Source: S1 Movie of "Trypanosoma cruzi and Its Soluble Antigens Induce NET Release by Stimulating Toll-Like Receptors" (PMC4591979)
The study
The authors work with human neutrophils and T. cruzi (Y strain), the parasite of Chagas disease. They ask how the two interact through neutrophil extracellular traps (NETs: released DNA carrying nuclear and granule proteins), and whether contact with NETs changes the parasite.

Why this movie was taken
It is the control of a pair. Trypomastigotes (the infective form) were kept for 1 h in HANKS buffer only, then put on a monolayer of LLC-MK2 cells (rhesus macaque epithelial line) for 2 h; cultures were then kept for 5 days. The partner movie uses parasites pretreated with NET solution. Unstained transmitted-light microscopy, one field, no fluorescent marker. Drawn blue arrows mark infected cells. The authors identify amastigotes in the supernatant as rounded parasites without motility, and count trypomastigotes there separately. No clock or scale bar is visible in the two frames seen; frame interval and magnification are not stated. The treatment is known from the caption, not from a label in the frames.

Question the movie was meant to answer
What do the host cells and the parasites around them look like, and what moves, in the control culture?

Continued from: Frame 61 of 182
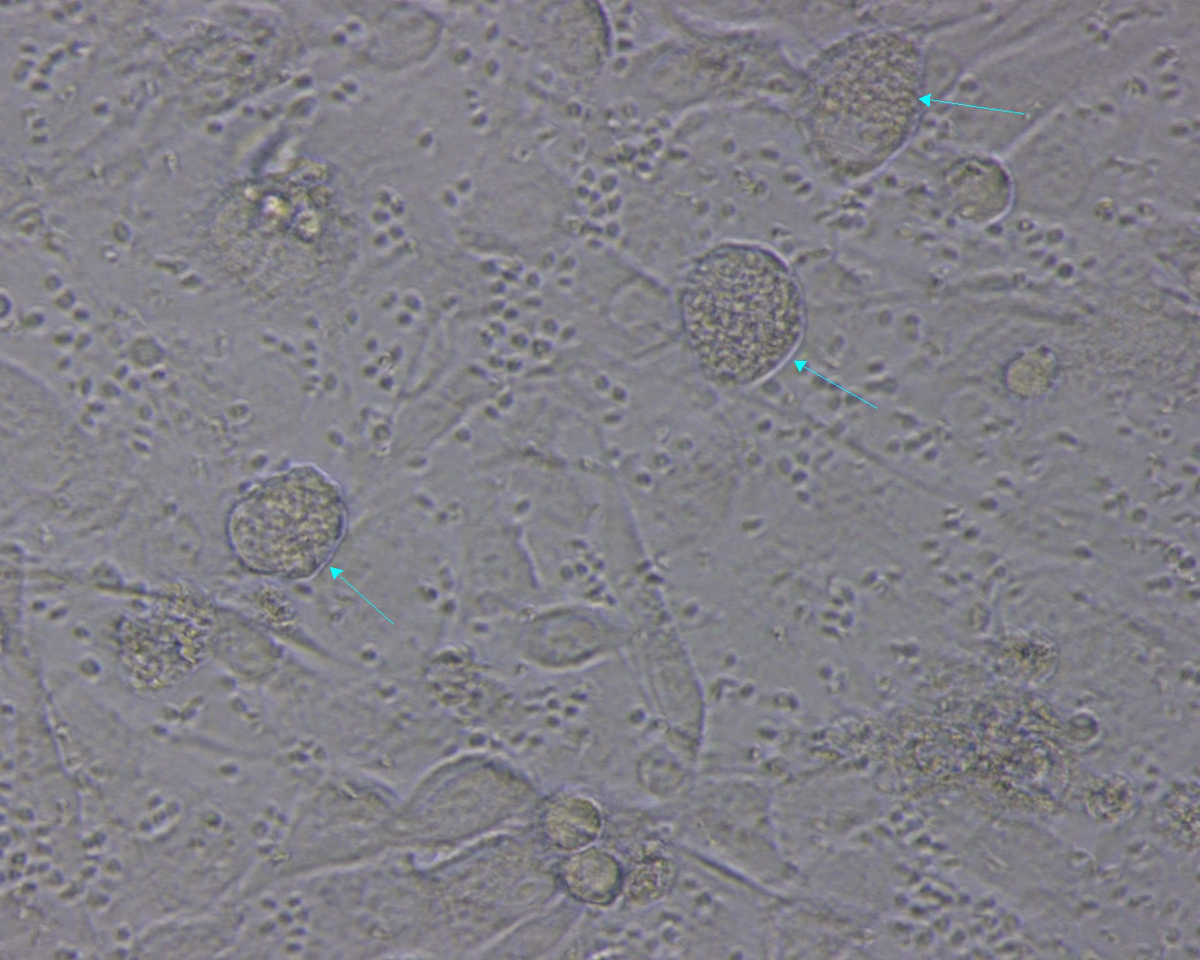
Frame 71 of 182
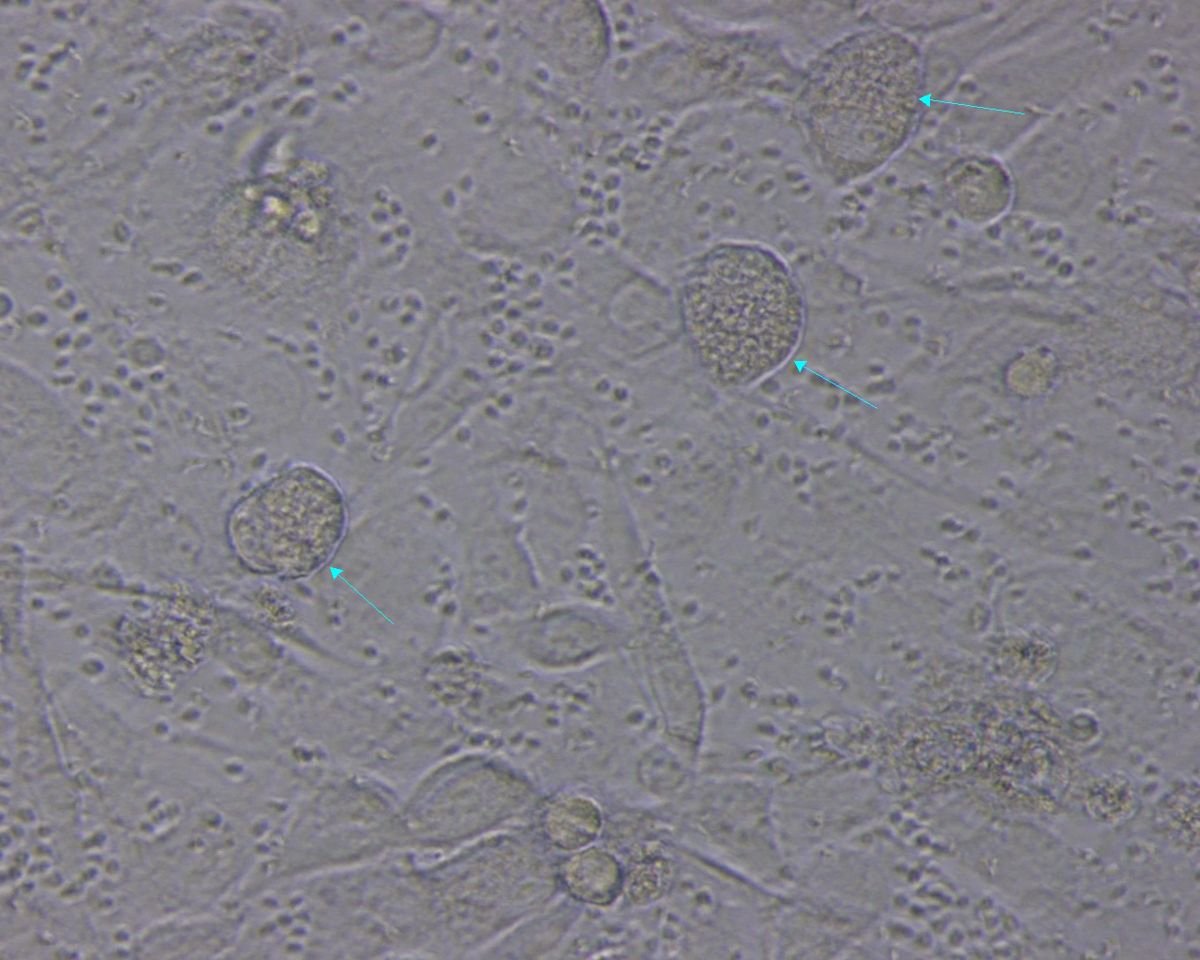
The infected hosts hold their load while motile parasites stay busy at the same sites outside. Below the middle host, slender bodies flex beside the thin edge of a flat cell, and a small rounded body tumbles in place nearby. The oval clusters between them keep their order. Trypomastigotes held at one end, or confined to a small area of the host surface, would behave this way, whereas free swimmers should leave. The dark spots on the granular round cell's rim stay still, so they are attached material rather than swimmers.

In the uppermost host, the smooth rounded body keeps its place, its edge and its inner spot although the granules above it have rearranged many times. A structure that ignores such churning is most likely the host nucleus. The middle host shows a smaller quiet area of the same kind at the end away from its granular bulk, so it too probably keeps a nucleus pushed to the rim. No arrowed host ruptures.

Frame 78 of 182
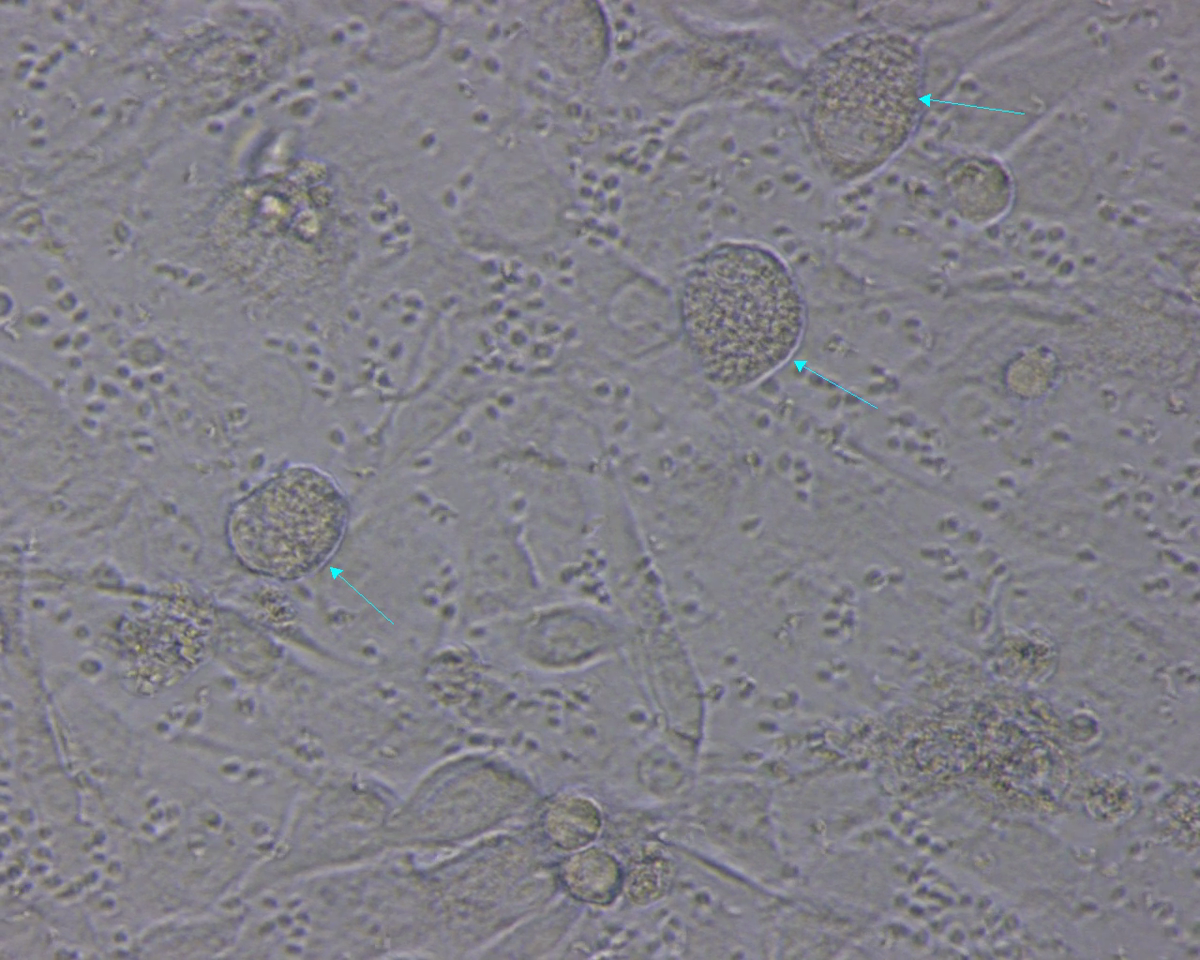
The culture remains in the same phase, with the hosts still holding their parasite load and probable trypomastigotes moving outside. Below the middle host, slender bodies keep flexing beside the thin edge of a flat cell, and the small tumbling body still turns on the spot. The ovals near them keep their order meanwhile. These movers stay close enough to be followed between neighbouring views, which supports parasites held or confined locally over fresh swimmers drifting through.

The granules of the middle host keep rearranging, and their fineness fluctuates without a trend, so there is no evidence that the parasites inside have changed form. The uppermost host's nucleus-like body is unchanged. No arrowed host opens, so the swimmers outside cannot be traced to any of these three cells.

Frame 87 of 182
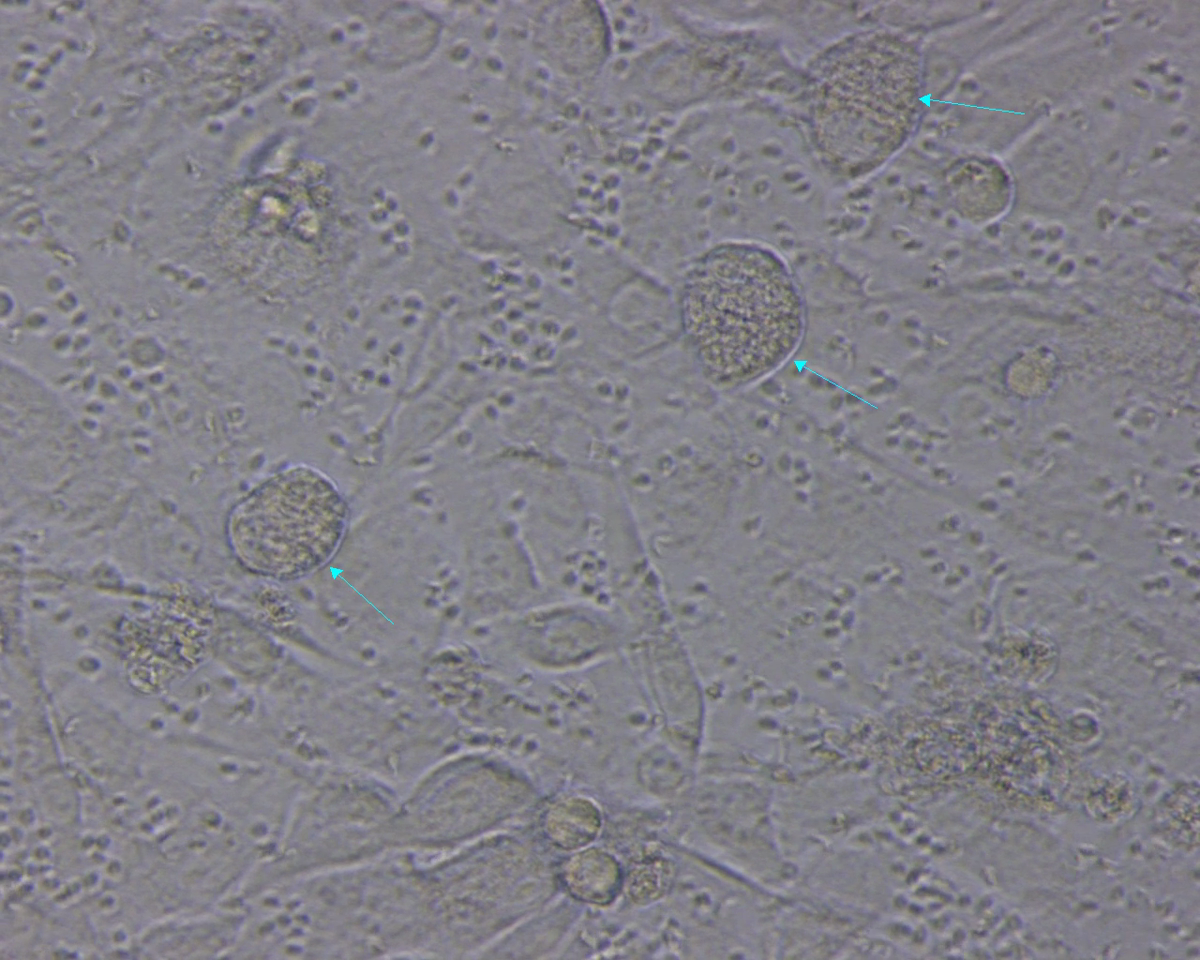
Trypomastigote-like parasites beat vigorously between the upper two arrowed hosts. Several slender bodies there bend into arcs, straighten, and slide across one another from frame to frame, near oval parasites that barely shift. Repeated bending and recovery without net drift points to flagellar beating, which debris would not show. The group stays in this small area throughout, so these parasites may be attached to the flat cell beneath, although a preference for this spot for other reasons is possible.

Inside the hosts, churning continues without release. The smoother zones of the uppermost and lowest hosts stay in place and keep their texture, which again suits displaced nuclei that the moving parasites do not invade. The middle host's granules rearrange without net flow inside an unbroken rim. No arrowed cell opens, and the flat neighbours hold their shape.

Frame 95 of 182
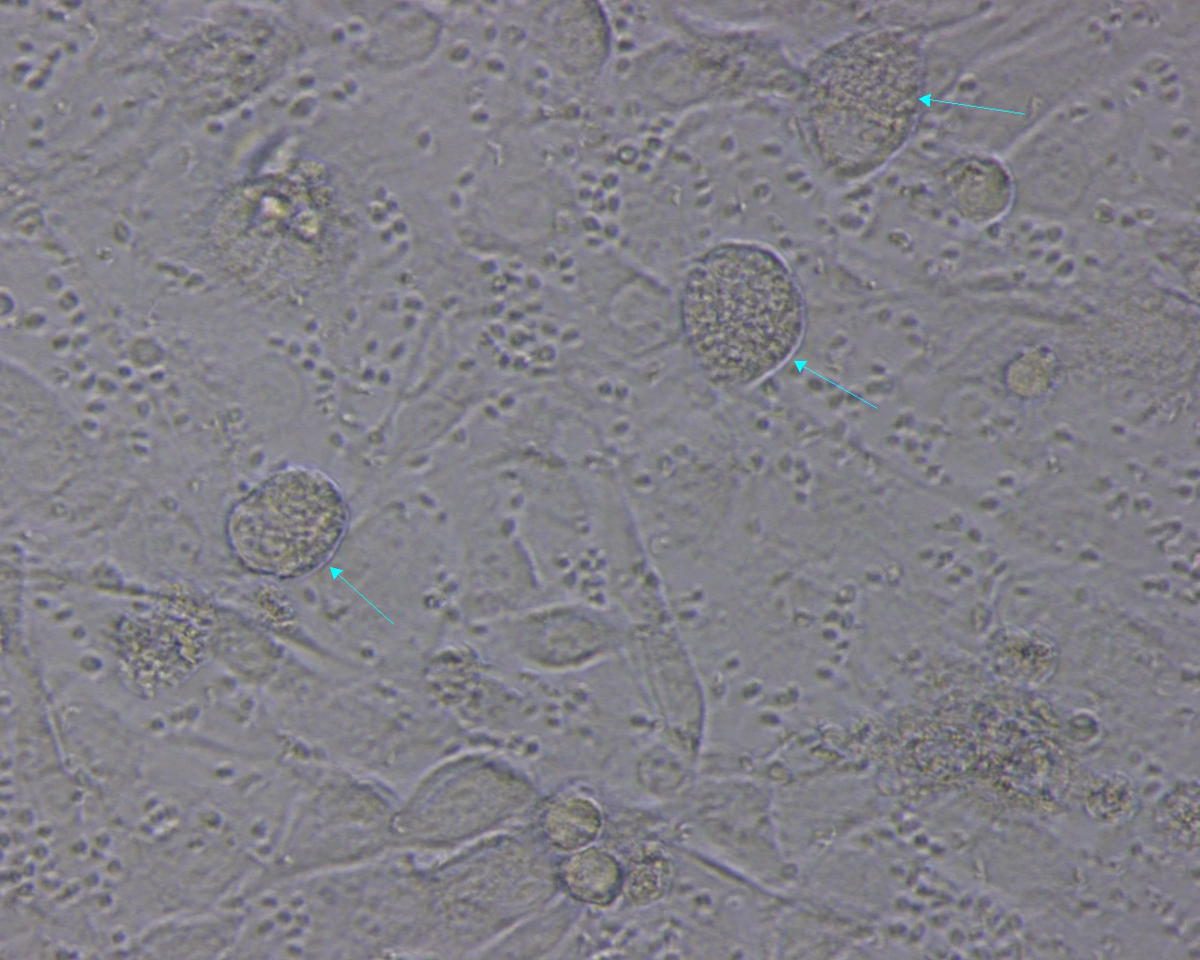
The culture remains in the same phase, with parasites probably still jostling inside intact hosts while slender ones beat outside. Between the upper two hosts the same small group of bodies keeps bending and straightening, and below the middle host others flex along the edge of a flat cell. Most oval bodies keep their arrangement beside them. Both groups persist, so motility is sustained rather than a series of chance crossings.

In the uppermost host, the packed granules end at the edge of the smooth, rounded body, which has not moved since the start and still shows its inner spot. It is most likely the nucleus, with the parasites confined to the cytoplasm around and above it. The middle host's granules keep rearranging without flowing one way, and its rim stays smooth. No arrowed host releases parasites.

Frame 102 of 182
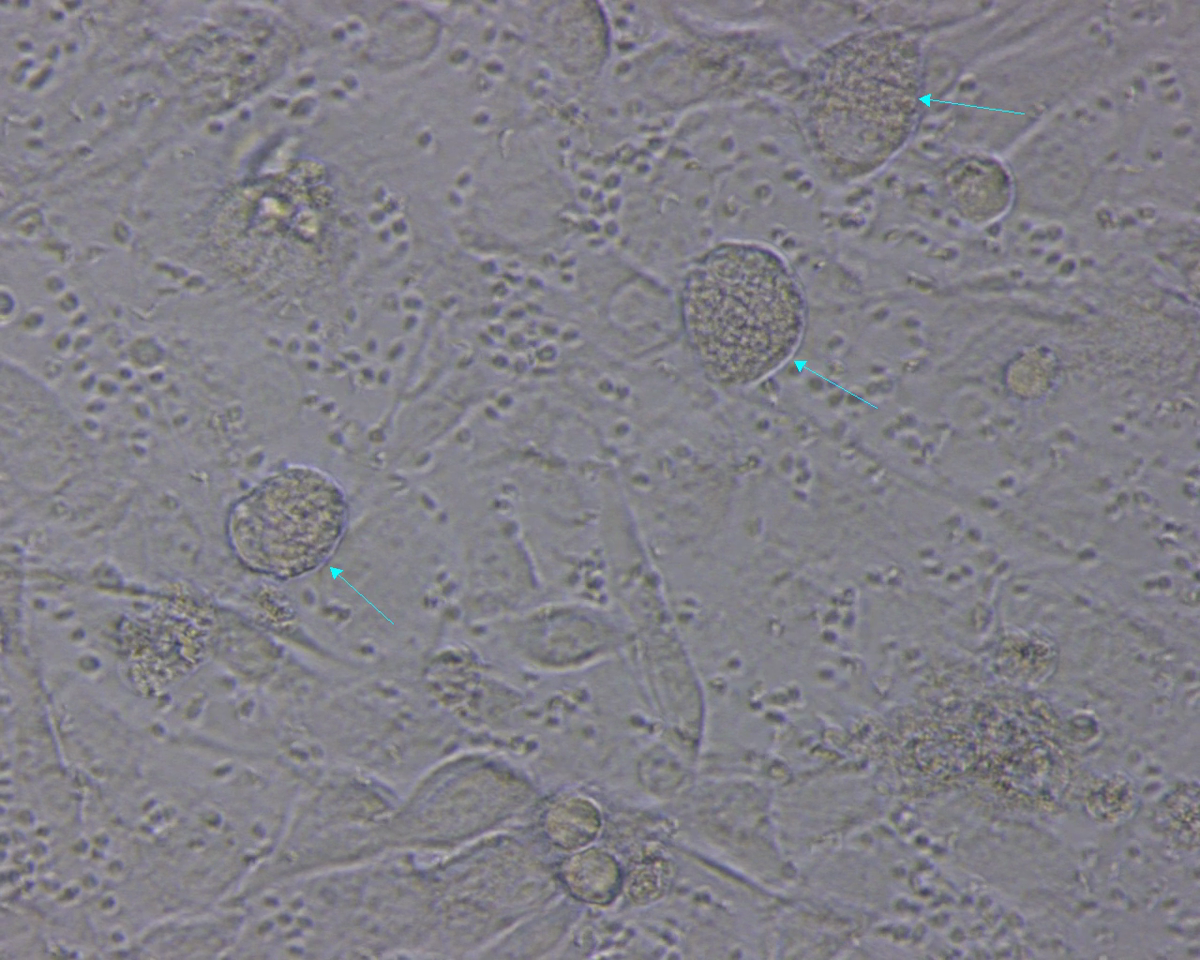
The parasites probably keep jostling in the cytoplasm of intact hosts, and the movement still stops at each cell's quiet zone. In the uppermost host, granules rearrange right up to the margin of the smooth, rounded body, but its outline and inner spot persist. The load therefore is not spreading into it, which strengthens the reading of a host nucleus.

The middle host's granules also change arrangement from view to view without net flow, inside a smooth, unbroken rim. Slender bodies below it still flex beside the same ovals and the same flat-cell edge, while neighbouring oval clusters keep their order, consistent with trypomastigotes held in place. No arrowed host ruptures, so continuing internal movement has not led to visible release.

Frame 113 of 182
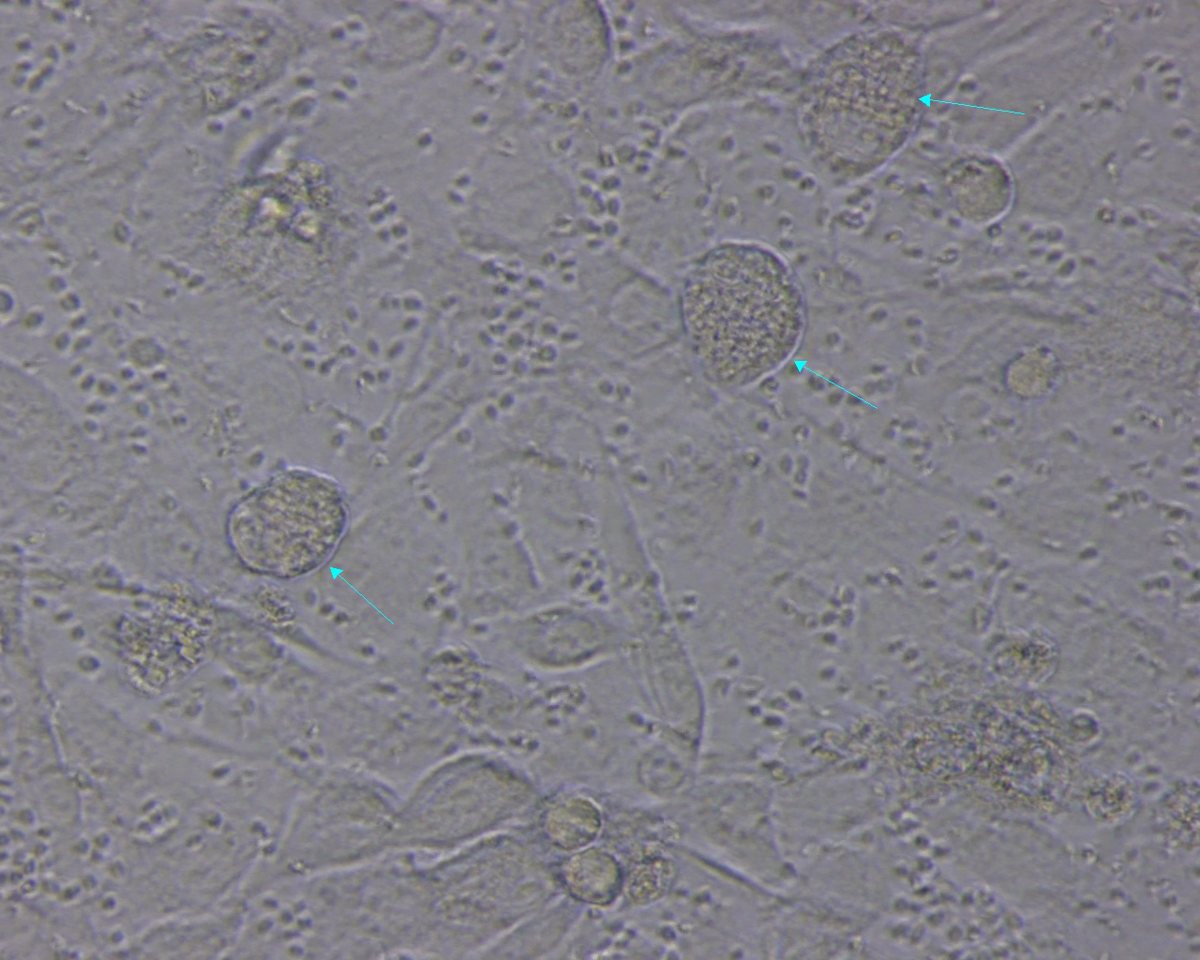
The culture stays in the same phase, with infected hosts still confining their load while trypomastigote-like parasites beat outside. Below and beyond the middle host, small slender bodies work at the same few places: beside the oval just under its rim, along the flat-cell edge, and by the end against a settled oval cluster whose members have barely moved. This suits trypomastigotes brushing against stationary parasites or the cell beneath them, although contact cannot be told from overlap at different depths. The dark spots on the granular round cell's rim do not move and are probably attached material.

Granules in all three arrowed hosts keep changing arrangement inside unbroken rims, with no net flow. The nucleus-like body in the uppermost host remains clear below the granules. Flat neighbours hold their shape, and no arrowed host ruptures, so parasite release has still not been seen.

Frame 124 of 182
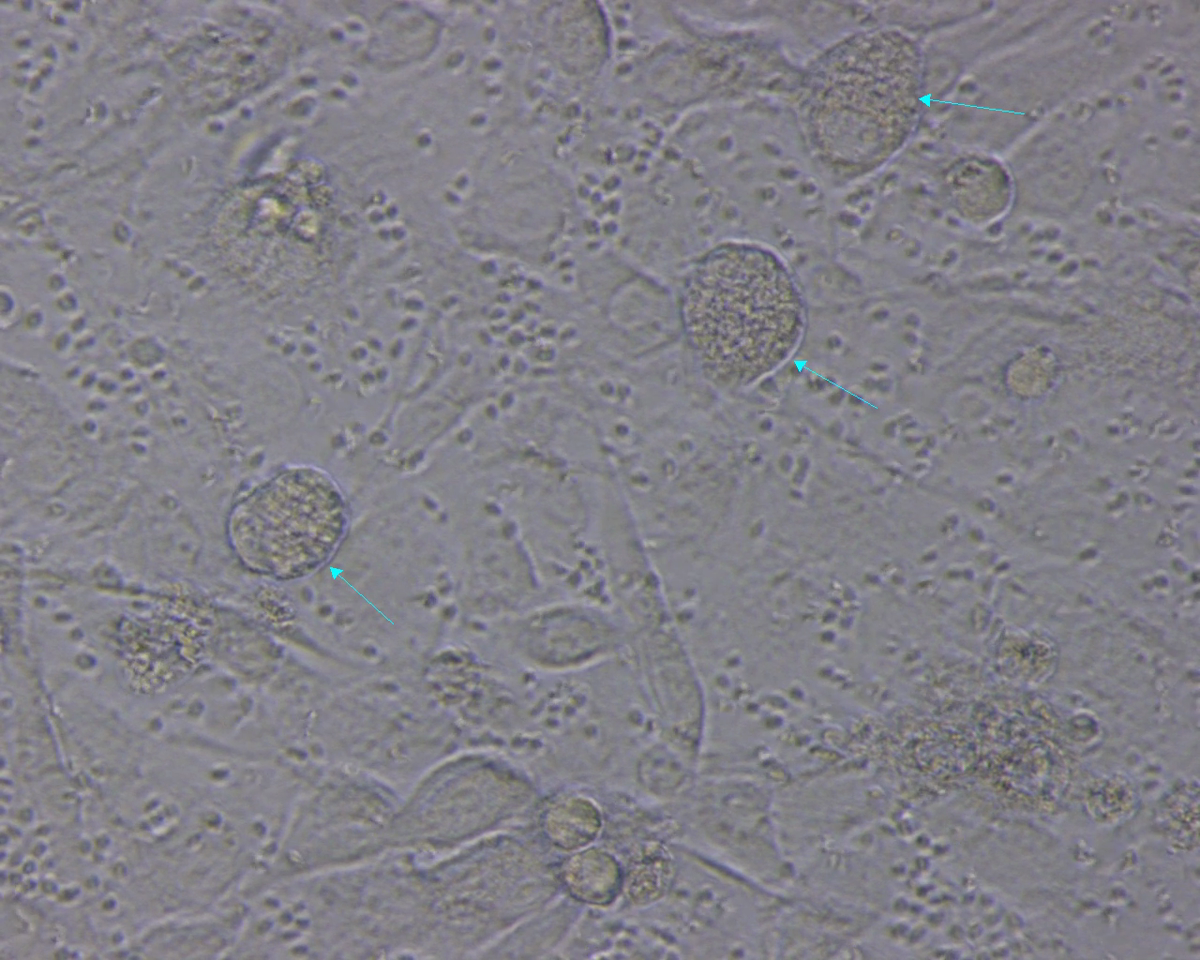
The culture stays in the same phase, with parasites probably jostling inside intact hosts while others beat outside. The middle host's granules change arrangement from view to view without net flow, and their texture shows no lasting shift, so the parasites in it have not visibly changed form. Its smooth rim is unbroken.

In the uppermost host, the smooth rounded body under the granules is unchanged, as expected of a nucleus.

Just below the middle host's rim, a pale, slender body wriggles beside the same oval throughout the interval, and another pair flexes along the nearby flat-cell edge. The oval clusters beside them keep their order. Their staying power suits trypomastigotes held at one end, and a body that stays beside an intact rim is not evidence of escape. No arrowed host ruptures, and flat neighbours hold their shape.

